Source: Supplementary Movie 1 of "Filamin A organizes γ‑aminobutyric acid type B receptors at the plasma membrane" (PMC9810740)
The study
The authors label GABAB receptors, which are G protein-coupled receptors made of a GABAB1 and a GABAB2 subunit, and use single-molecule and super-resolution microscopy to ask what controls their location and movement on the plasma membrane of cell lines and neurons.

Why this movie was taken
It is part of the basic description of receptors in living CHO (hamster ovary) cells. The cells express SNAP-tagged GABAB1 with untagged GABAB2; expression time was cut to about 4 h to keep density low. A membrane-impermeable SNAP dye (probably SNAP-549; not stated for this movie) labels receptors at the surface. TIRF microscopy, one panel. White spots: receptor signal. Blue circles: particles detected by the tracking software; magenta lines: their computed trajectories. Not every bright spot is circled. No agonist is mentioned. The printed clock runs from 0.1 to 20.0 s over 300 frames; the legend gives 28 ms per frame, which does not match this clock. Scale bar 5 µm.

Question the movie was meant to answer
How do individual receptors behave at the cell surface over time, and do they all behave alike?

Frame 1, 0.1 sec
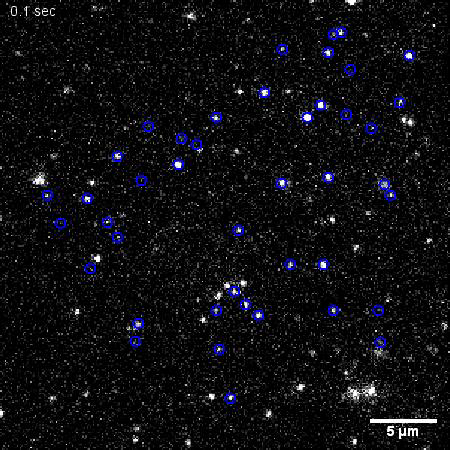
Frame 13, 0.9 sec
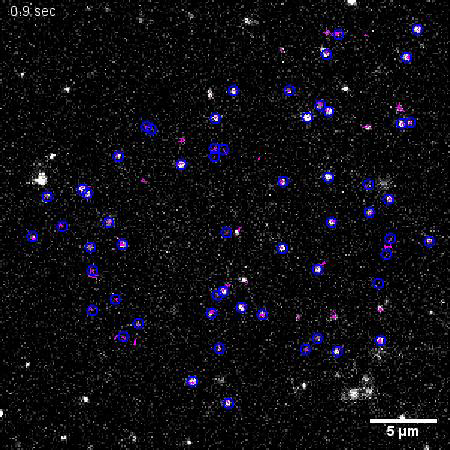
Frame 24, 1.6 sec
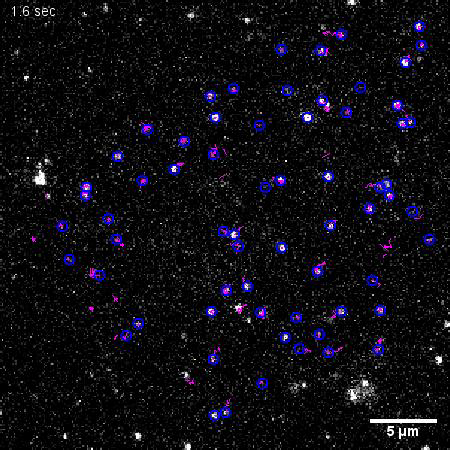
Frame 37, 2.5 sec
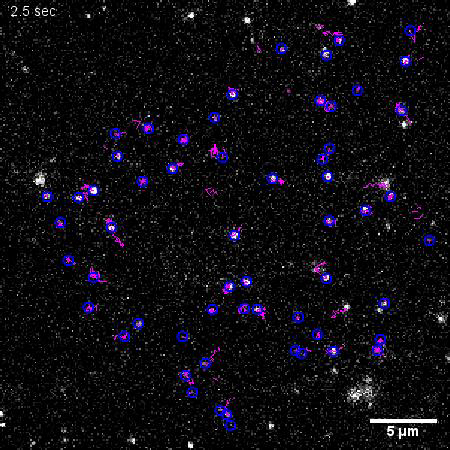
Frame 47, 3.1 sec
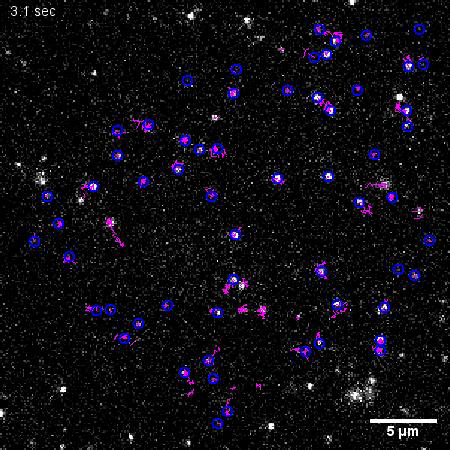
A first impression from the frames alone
One membrane spot holds receptor signal from the first frame to the last. The notes date this site to 1.0 s. In the contact sheets a bright uncircled receptor already lies there at 0.1 s, and the site is tracked at 0.6 and 1.2 s. It goes dark, is bright again from 3.7 s, and is still circled at 20.0 s. At 0.1 s about eight bright receptors form a small arch around it, one of the densest parts of the field. Known: one dye can blink, and clathrin structures or actin-linked scaffolds can hold receptors. Inference: this may be a reusable capture or recycling site rather than one tethered receptor. CHO cells lack synapses, so a durable site would need a non-neuronal scaffold.

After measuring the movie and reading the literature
A flickering, motionless spot, not a proven trap
One spot in the cell area lights up again and again at the same place for the whole movie, but in all 5 clear dark periods it relit with no visible receptor moving in, so it looks more like flickering dye fixed in place than a site that repeatedly catches receptors.

What cannot be tested comes first. No movie shows the dye on glass, an untransfected cell, or actin or clathrin at this site, so the cause of its behaviour is inferred.

The spot itself is real. It lies at (217,295) px, is bright and uncircled in frames 1-2, and is circled in 245 of 300 frames up to frame 300. It stays within about a pixel, and its mean position differs by about 32 nm before and after a 31-frame gap that holds only brief flashes. 'Holds signal' should therefore read 'returns'.

It is not the only such place. Seven others are circled in 229-256 frames with similar scatter, though none of those seven has so long a gap. The arch of about eight receptors is visible, but at 0.1 s the densest patch is no denser than chance (P=0.81); at frame 5 it is (P=0.01), so the crowding claim is mixed.

Does the site catch receptors? A capture site should show diffusing receptors coming in and stopping. Of nine dark runs of three or more frames, five were clear. In 5 of 5 no visible spot moved in before the relighting, and in 4 of 5 none left when it went dark; at frame 24 a merge with a neighbour is possible. One receptor did approach over frames 156-188, but passed at about 0.4 um and went off to the right. Faint, unlabelled or axially arriving receptors would escape this test.

The simpler account is dye that switches off and on while fixed. One of three point sites beyond the tracked area, (191,15), does so repeatedly; another only dips and the third just goes out. Rhodamines on glass are reported dark for tens of milliseconds to hundreds of seconds, and dye stuck under live cells is a known source of immobile spots. Anchored receptor or coverslip dye cannot be told apart here.

Some results lean the other way. At frames 165-187 the surrounding light rises several-fold, which one dye does not easily explain, though a neighbour lies close and another crowded site reaches similar values. Site (328,176) hardly blinks at all. In Movie 2 two places are circled again after 52 frames, and in Movie 3 a receptor goes back and forth along one fibre stretch.

The paper already reports immobile receptors and trapping on actin. For this one site, fixed blinking dye is about 75% likely and a reused capture site about 12%.

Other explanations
1) Capture or scaffold site used by several receptors, about 12%. For: the 165-187 episode; frame-5 local density P=0.01; Movie 2 has two places circled again after a 52-frame gap, and in Movie 3 one receptor goes back and forth along the same fibre stretch, so returns to an actin region do occur. Against: 0 of 5 clear relightings with a visible arrival; the lower neighbour approached over 156-188, passed at about 0.4 um and left to the right by 198. Unlabelled, dark or axial arrivals are not excluded. 2) Endocytic/recycling site or vesicle, about 8%. For: glow to about 1.2 um at 165-187. Against: it is lopsided toward a neighbour and bright single spots such as (307,117) also have wide wings; no spreading shown; no clathrin channel. 3) Tracker, drift or splice artefact, about 5%: no duplicated frames, white signal seen without overlay, other sites change independently. Coverslip dye versus anchored receptor stays open: persistent sites are 3 in 54,402 px outside and 10 in 129,931 px inside my hull of the circles, and 'outside' may still be cell, background 8.8 versus 10.8.

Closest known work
Nearest opened: PMC9810740 (passages): same receptor and cells, immobile class and transient trapping on actin; no analysis of one recurring site seen. PMC10821931 (passages): rhodamines on glass blink with off times from tens of ms to hundreds of s; glass, no cells, not SNAP-549. PMC3774629 (passages): dye stuck to glass gives immobile spots in live-cell tracking, hard to tell from immobile receptors; EGFR affibody. PMC8807474 (passages): GABAB spots in HEK cells bleach in one to four steps; no recurring sites in passages read. Not opened, search openings only: PMC4648588 (EGFR immobile in clathrin pits), PMC7060040 (KRas immobile in about 70 nm domains). Left as new: only the description of this one site; no new mechanism.

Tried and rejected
Arch density: not special at frames 1-2 (P 0.81, 0.78), raised at frame 5 (P 0.01); three frames tested, no correction (a check undercounted circled spots). Uniqueness of persistence: rejected, 7 sites similar, though this gap is longest. Arrival/departure search: no arrivals in 5 of 5, one ambiguous departure; the same detection did follow a passing neighbour. Inside/outside comparison for coverslip dye: inconclusive. Spreading halo of exocytosis: not established, neighbour contamination. Counting emitters by intensity: impossible with saturated, overlaid cores. Dark-time statistics against dye on glass: cannot be run.

